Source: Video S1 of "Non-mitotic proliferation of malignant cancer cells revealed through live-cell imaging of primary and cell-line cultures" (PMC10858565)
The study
The authors culture cells from patients' brain tumours, and two cancer cell lines with or without anti-cancer drugs, and use live-cell imaging to look for unusual cell behaviours, including ones related to division.

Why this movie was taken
It records how individual cells behave towards neighbouring cells and debris in primary culture. Four clips play in sequence: A (0-24 s of playback), B (24-33 s) and D (39-51 s) are Case 1, a second-recurrence Grade III hemangiopericytoma from a patient given chemotherapy before surgery, cultured in drug-free medium; C (33-39 s) is Case 70, a brain metastasis of breast cancer. Clip A is grey transmitted light; D adds blue, presumably the DNA dye Hoechst 33342. In D, red, yellow and blue arrows mark three nuclei; green and purple arrows mark places of interest on the cells. The methods give phase contrast every 5 min, or every 8 min for Hoechst-stained cells; intervals for each clip are not stated. Scale bars 20 µm.

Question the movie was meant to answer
What happens, if anything, between cells and their neighbours or nearby material, and to their nuclei, over time?

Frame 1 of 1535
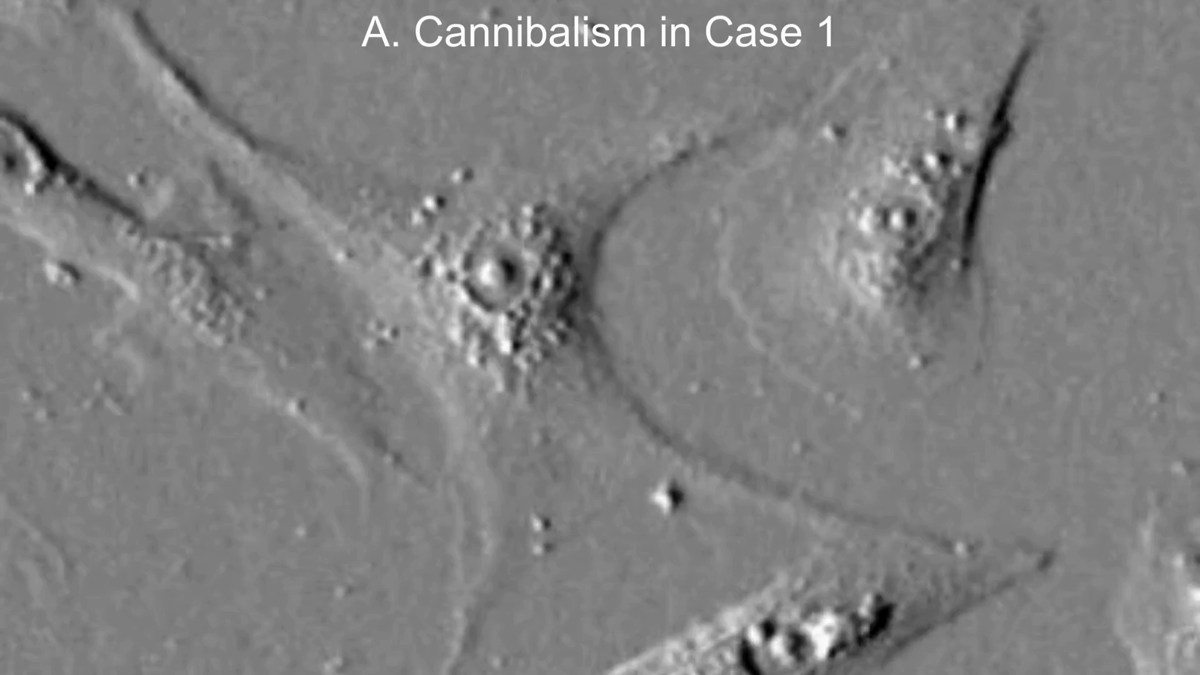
These are tumour cells from a recurrent hemangiopericytoma, a mesenchymal tumour, growing attached to a dish without drug after the patient's chemotherapy. Such cells normally crawl by pushing out thin, actin-driven lamellae, gripping the substrate and pulling the rear along by actomyosin contraction. They can also take up material by wrapping membrane around it and passing it to lysosomes. The clip asks whether they do this to neighbours or debris; "cannibalism" is the authors' label, and one frame cannot show it.

At the start the cells are interphase-like, spread and apparently intact. The central cell has a nucleus with one prominent nucleolus, ringed by refractile granules that are probably lysosomes, other vesicles or lipid droplets; unlabelled contrast cannot tell which. Its long arms are joined by smooth, inward-curving edges, as expected of a cortex under tension between adhesions. The neighbour facing that concave edge spreads a thin, curved lamella toward it, while its opposite side is thick and straight, suggesting a polarised cell, though direction of travel needs later frames. A narrower, thicker cell lies beneath the central cell's lower arm. Small refractile particles lie around and perhaps on the cells, possible debris for uptake. No cell is rounded for mitosis, blebbing or visibly engulfed.

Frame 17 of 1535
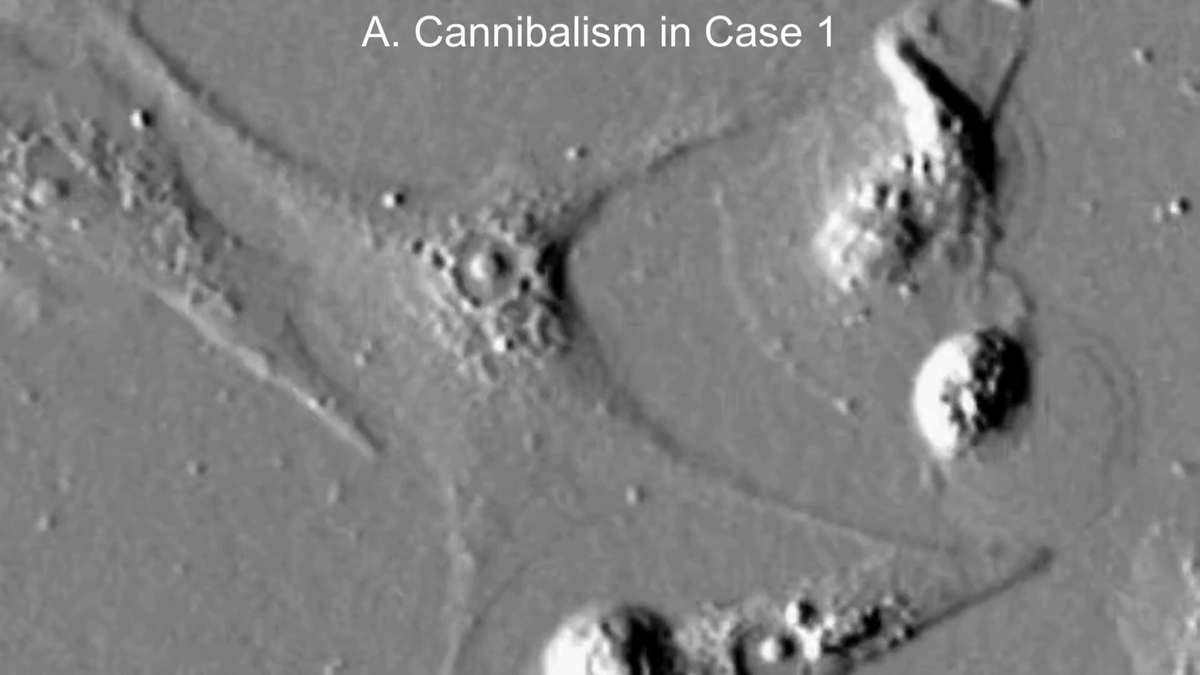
Rounded cells have now come into contact with the spread cells, setting up possible uptake without yet showing it. A compact, granular sphere lies beside the neighbour, a thick elongated body lies along that neighbour's straight edge, and a lumpy strand joins the two; another sphere touches the narrow lower cell. They appear abruptly, while the spread cells keep their nuclei and positions, so they came in from outside rather than rounding up from these cells. The sphere sits at the rim of a broad, very thin lamella that was not there before, and the elongated body carries a similar fringe. This linked pair is therefore probably alive and attached, perhaps two recently divided sisters, rather than debris. The other sphere shows no such margin in view and could be dying, mitotic or loosely attached.

Before the pair arrived, the neighbour had already pushed a thin lamella toward that site, beyond its straight edge. It therefore protrudes on more than one side, which weakens my earlier suggestion of simple polarity. No membrane of the neighbour visibly encloses the sphere. The central cell's concave edge has drawn slightly inward and thickened near the nucleus, consistent with actomyosin contraction.

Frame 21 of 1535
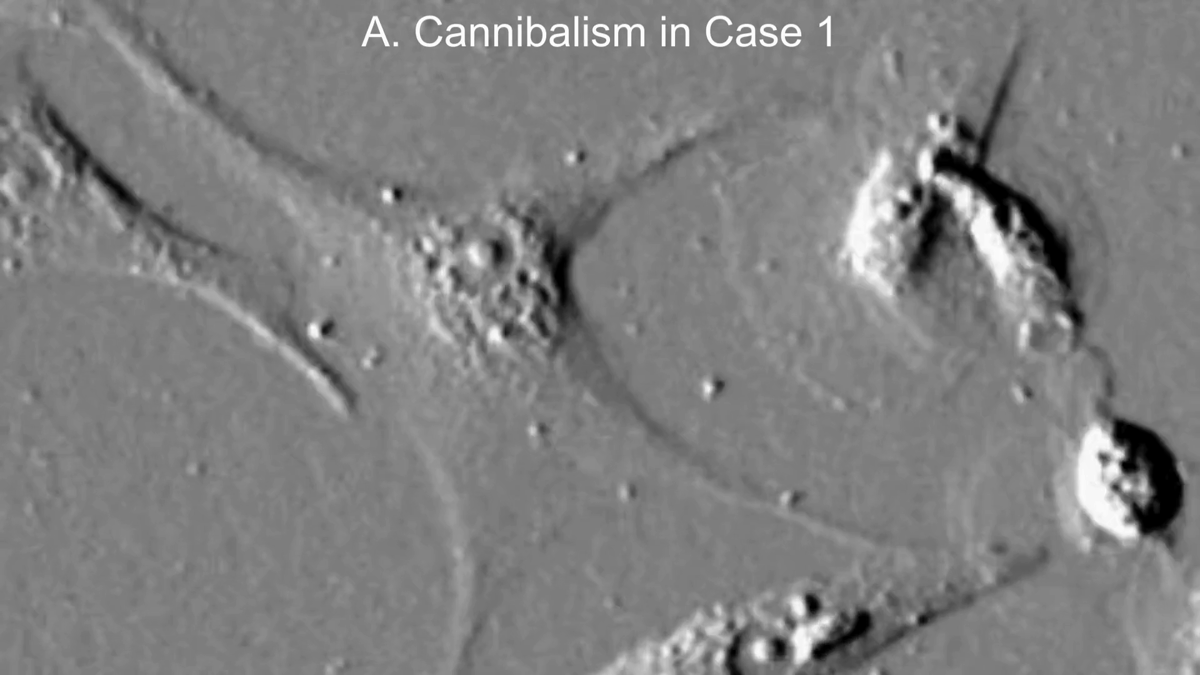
Contact has not led to engulfment: the rounded cell moves away from the neighbour and its elongated partner swings after it. In one recorded step, followed by no visible change, the sphere shifts by more than its own diameter while staying whole and granular. The elongated body turns the same way along the neighbour's edge and ends in a small rounded tip, from which the wavy strand still runs to the sphere. The strand therefore links these two bodies, not the sphere and the neighbour. Thin curved margins are seen beside both in their new positions, so they are probably living cells crawling past. The link could be an adhesive membrane tether, a trailing process or the remains of an incomplete division.

The other sphere has left the narrow cell, which shows no obvious new vacuole, so loose attachment and departure is likelier than ingestion. Meanwhile the cell at the far side of the central cell draws its body back and its margins become concave, consistent with actomyosin retraction between remaining adhesions. The central cell holds its shape.

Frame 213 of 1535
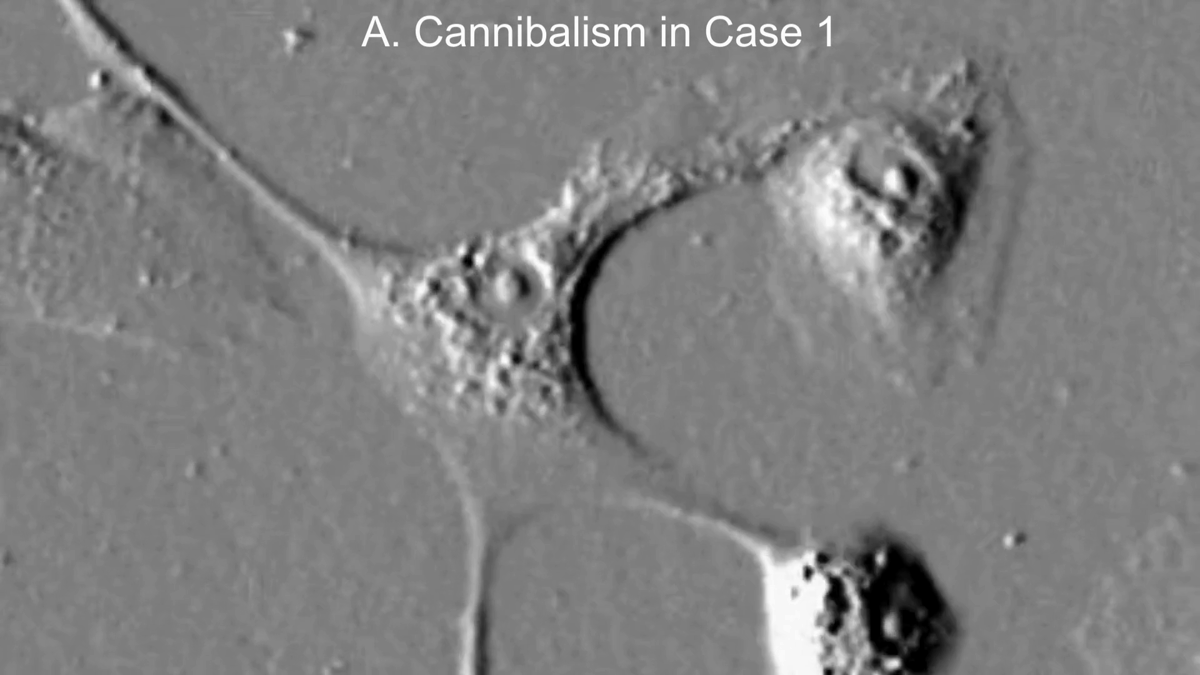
The central cell is remaking its contacts while the cell attached below it contracts and rounds up. That narrow lower cell keeps its shape at first, then shortens, becomes a thick granular ball, and stays rounded, still joined to the central cell's lower arm. Loss of adhesion with cortical contraction probably drives this. Mitotic rounding or early death could look similar, but no division follows here, and a nucleolus-like spot now visible inside argues against mid-mitosis.

The central cell's upper arm first pulls back, then slowly regrows, thick and granular, until it reaches the neighbour. Its inner edge deepens into a smooth arc, as expected of a contractile cortex slung between two anchored ends.

The linked pair leaves the neighbour early. The elongated body is seen moving off whole, with a thin curved margin beside it, so the neighbour did not eat it. The sphere goes between recorded views, so its fate is not shown. The neighbour first condensed around a single nucleus, then flattened again as the arm arrived. This shows contact, not engulfment.

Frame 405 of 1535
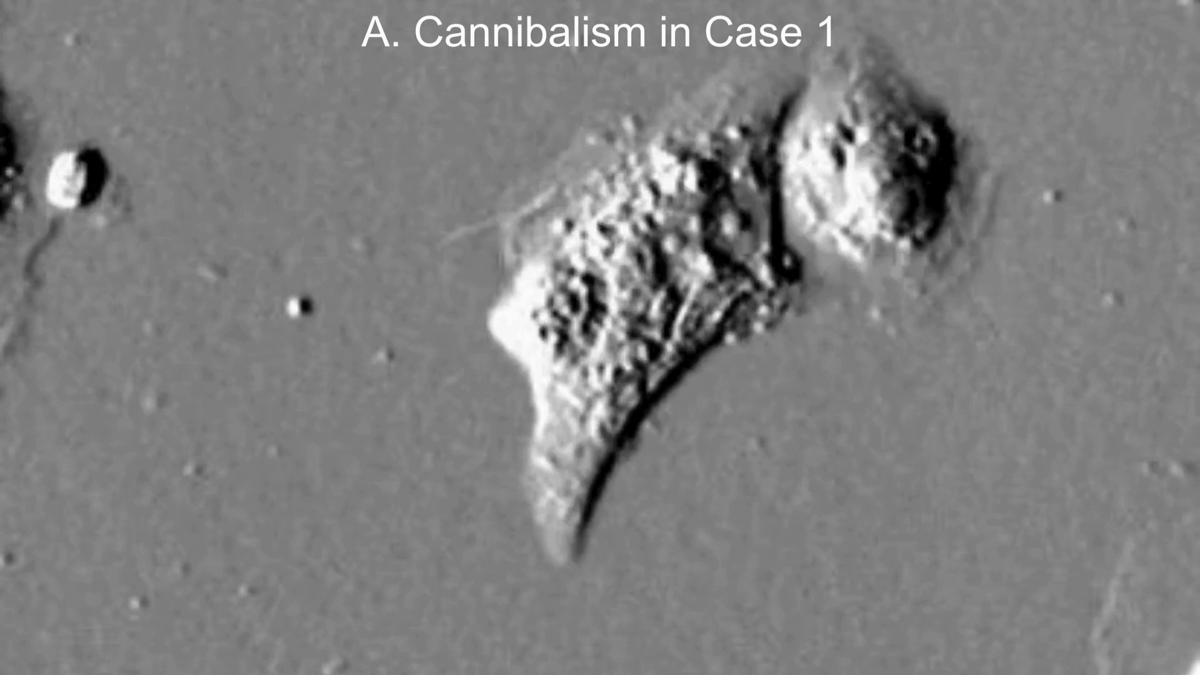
The central cell closes over the rounded cell attached below it, the clearest engulfment-like sequence so far. Its lower arm shortens until the two bodies touch, then its thin margin spreads alongside the captive. The captive becomes a spindle, its exposed part shrinks steadily, and its inner end lies in a rounded, vacuole-like pocket with the tip still outside. The tip then goes in, and for several views a closed ring with a nucleolus-like spot sits inside the body, apart from the host nucleus, as a swallowed cell in a vacuole or its nucleus would look. Coarse granules and a taut new edge then blur it. Actomyosin pulling and membrane wrapping probably do this, though the captive could be pushing itself in, as in entosis; sliding beneath the host is not excluded.

On the opposite side the host loses the end of its longest arm. A granular swelling there draws away along a thinning strand, the strand parts, and the swelling stays behind and rounds into a small ball while the stump retracts. The host probably tore off a piece of its own cytoplasm, though a second cell joined to the arm could look the same. A second granular ball docks near the stump and now forms a thick, pitted bulge, perhaps being taken up.

The neighbour loses and regains contact, then thickens and rounds but keeps a distinct boundary.

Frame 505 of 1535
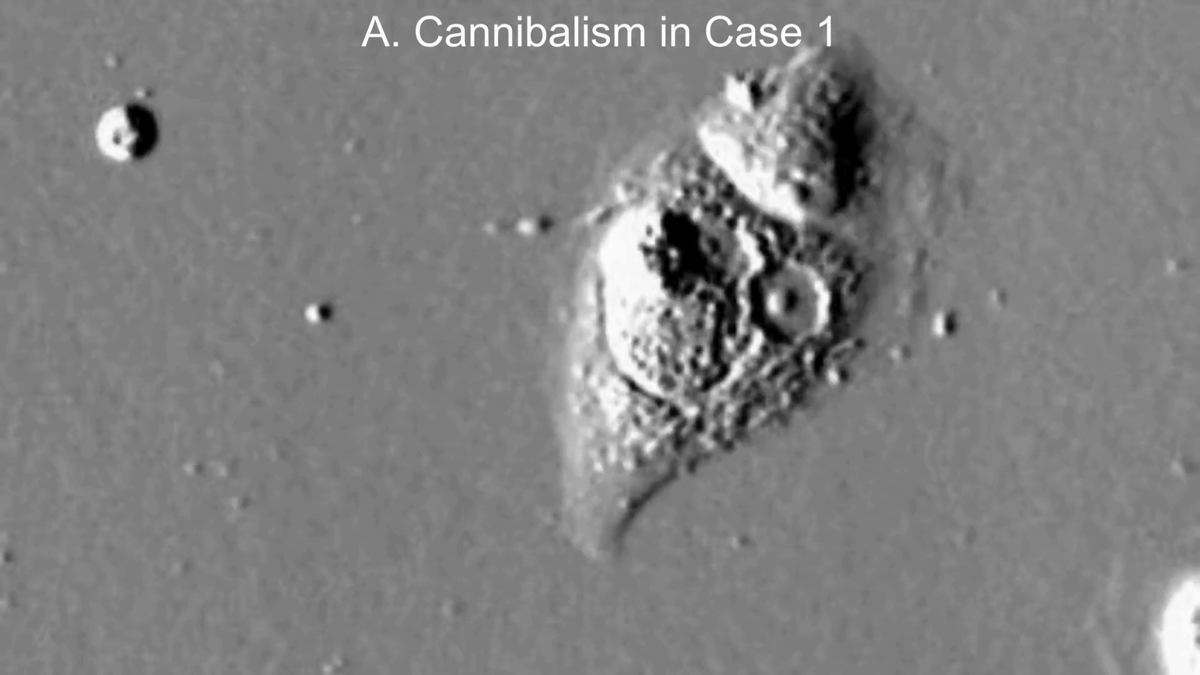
The central cell now appears to hold swallowed material in one large compartment, the strongest evidence so far for cell-in-cell uptake. For the first half of this interval its body stays coarsely granular, with the thick bulge still on the side opposite the neighbour. Then, quite quickly, the bulge merges into a broad dome, and a curved boundary closes around a rounded, granular mass beside the nucleus. This looks like a phagosome-like vacuole whose contents have rounded up or been gathered together. They could be the first captive, the second ball or both, and a body lying above or below the cell remains possible.

The host nucleus stays intact with its nucleolus, squeezed to one side, so the host is probably alive. The mass has not clearly shrunk, so digestion is not shown. Meanwhile the long arm widens and shortens as the host respreads.

The neighbour compacts into a smooth spindle, shifts along the host, then spreads again, its edge now overlapping the host's upper margin without visible engulfment.

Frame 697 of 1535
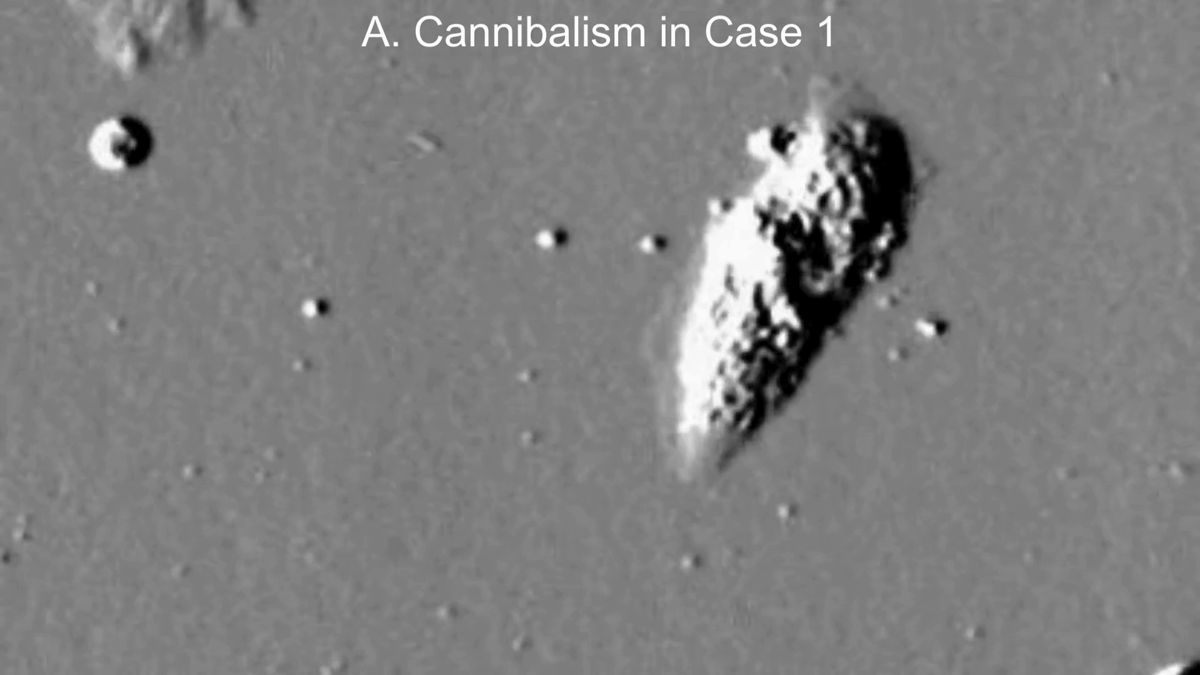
The host cell contracts violently and sheds material, while its neighbour rounds up against it and stays recognisable. First the large compartment's outline fades into even granularity, while the host's nucleus remains a clear ring for a time. Knobbly bulges then pile up along the contact, and a smooth ball rises at the host's flank, detaches and drifts away. It may be a large bleb pinched off or expelled contents; its appearance cannot tell which.

Next the host body snaps back from the contact, leaving a cap of knobs against the neighbour and only a thin sheet between, then closes up again as a thick, lumpy mass with its long lower arm gone. Strong actomyosin contraction with blebbing probably explains this. Early death could look similar, but the host later spreads a broad, thin lamella from its lower end and the bulges subside, which favours a living cell.

The neighbour rounds into a smooth ball on a narrow contact, briefly extends a thin lamella of its own, then flattens onto the host. A small pitted knob on its surface persists throughout, and a cleft still marks its lobe. The pair is therefore joined and perhaps partly overlapped; engulfment or fusion of the neighbour is not shown. The compartment's loss from view shows neither digestion nor release.

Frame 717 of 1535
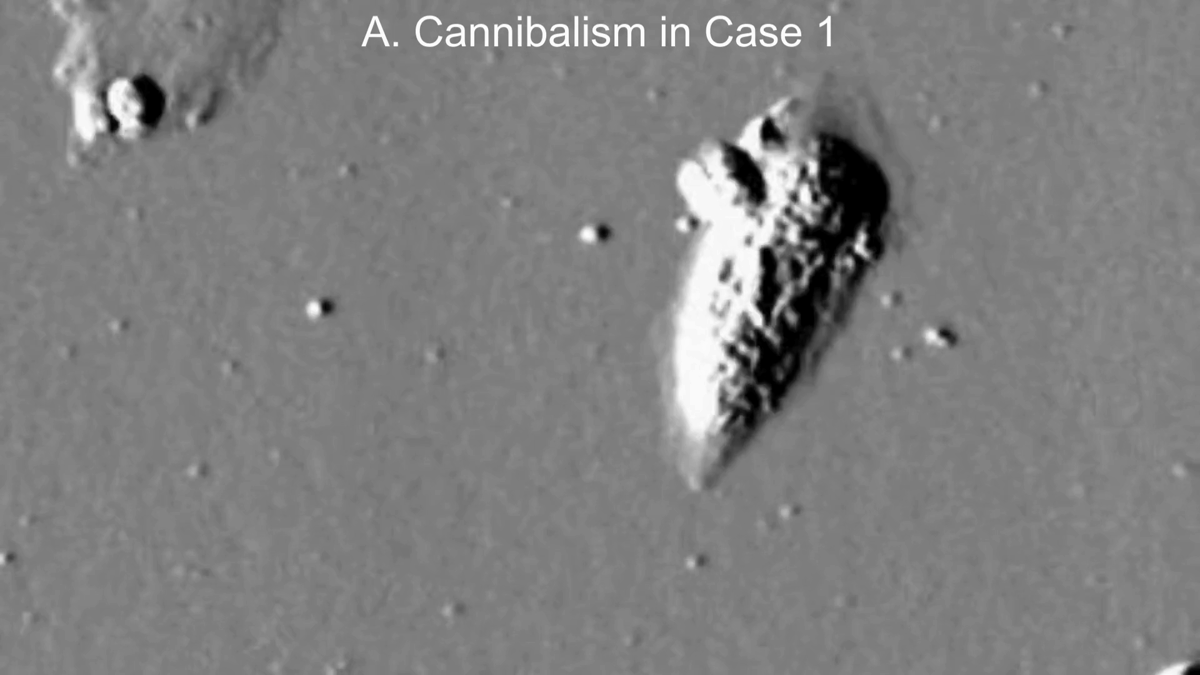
The joined cells are reorganising: the deep granular cleft between their two lobes fills in, while a smooth knob rises on one side of the junction. The knob starts as a small lump on the host's side, grows steadily, then stands out behind a sharp furrow. Its persistence suits swallowed material or cytoplasm bulging out better than a brief pressure-driven bleb, though a long-lived bleb is possible. The neighbour's lobe is still there with its own small pitted knob, and a thin lamella widens from its blunt end. The neighbour is thus probably alive and outside the host, or only partly overlapped by it; fusion is unproven.

Two nearby particles shift toward the pair while a more distant one stays put; a thin, barely visible cell margin may be drawing them in.

A separate cell spreads in and meets the ball left when the central cell's long arm parted. The ball stays still until contact, then moves onto the cell's edge intact. This suggests adhesion and pulling by the lamella, possibly the first step in taking up another cell's shed cytoplasm, but enclosure is not visible.

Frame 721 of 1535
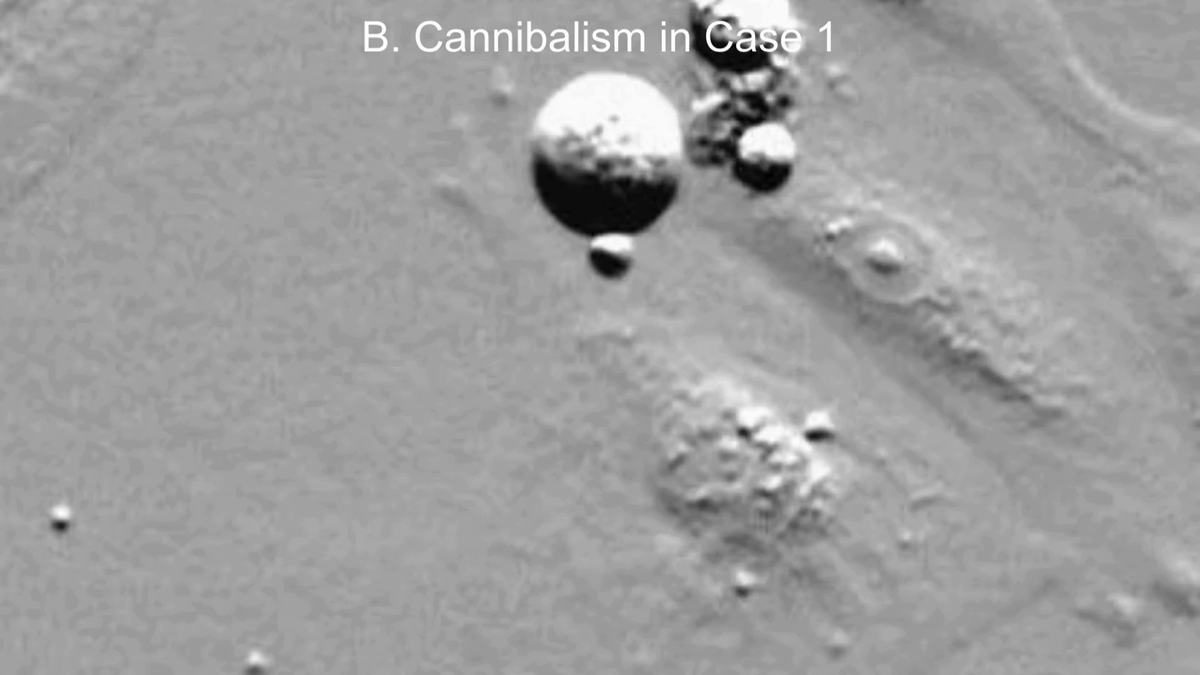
Clip B moves to another field of the same tumour's culture, so nothing here continues clip A, which ended without settling whether the neighbour was engulfed or only overlapped.

Here very flat, spread cells lie beside rounded material they might take up. One elongated cell is in interphase, with an intact oval nucleus, a single large nucleolus, and granules strung along its long axis. Another carries a dense cluster of refractile granules over its central body. These could be lysosomes, lipid droplets, earlier-ingested material or debris stuck on top.

Next to these cells sits a large, smooth-edged sphere with a small sphere attached, and a granular clump bearing further spheres. The clump looks like a disintegrating cell with apoptotic bodies. The large sphere is less certain: it could be dying, with the small sphere a bleb or fragment, or simply rounded and loosely attached, even mitotic, though no chromosomes are visible. No membrane cup surrounds either, so this is proximity, not yet uptake.

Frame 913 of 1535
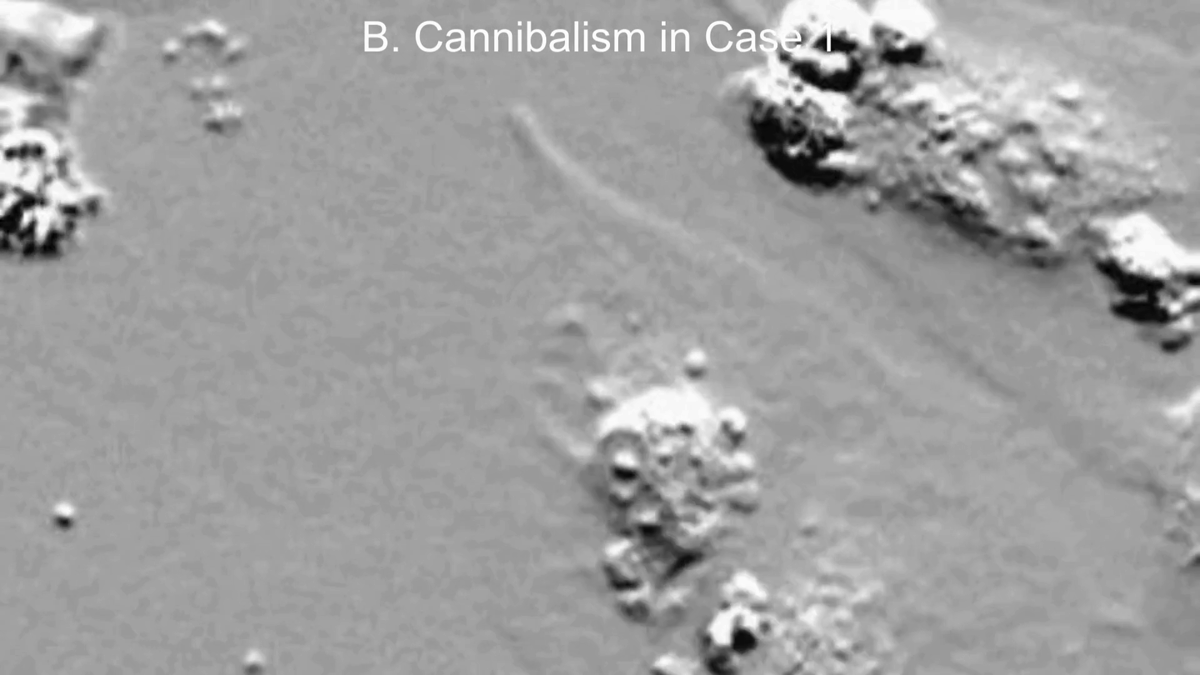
A dying cell bursts into dozens of spheres, and the central cell gathers and flattens many of them, the clip's best sign so far of scavenging. The large sphere becomes, within one recorded step, a rosette of small spheres around a core; the rosette loosens and scatters over the flat cells, while the core drifts to the central cell and is gone a view later. This looks like apoptotic fragmentation and makes my mitotic alternative unlikely.

Many spheres settle in an arc around one side of the central cell, probably at the margin of its thin lamella. Then, in place and mostly within a step or two, they lose their relief and become pale, low rings. Uptake into the thin cytoplasm would do this, although collapse or flattening on the surface could too. Only afterward does the arc sweep inward to the thickened, knobbly body, probably on retrograde actin flow, while isolated particles on the bare dish stay put. The heaviest cluster reaches the body's edge but later lies apart.

The first elongated neighbour slides out of the field. A second elongated neighbour, whose nucleus has two nucleoli, moves in; spheres on it flatten too, and larger clumps come to lie at both its ends.

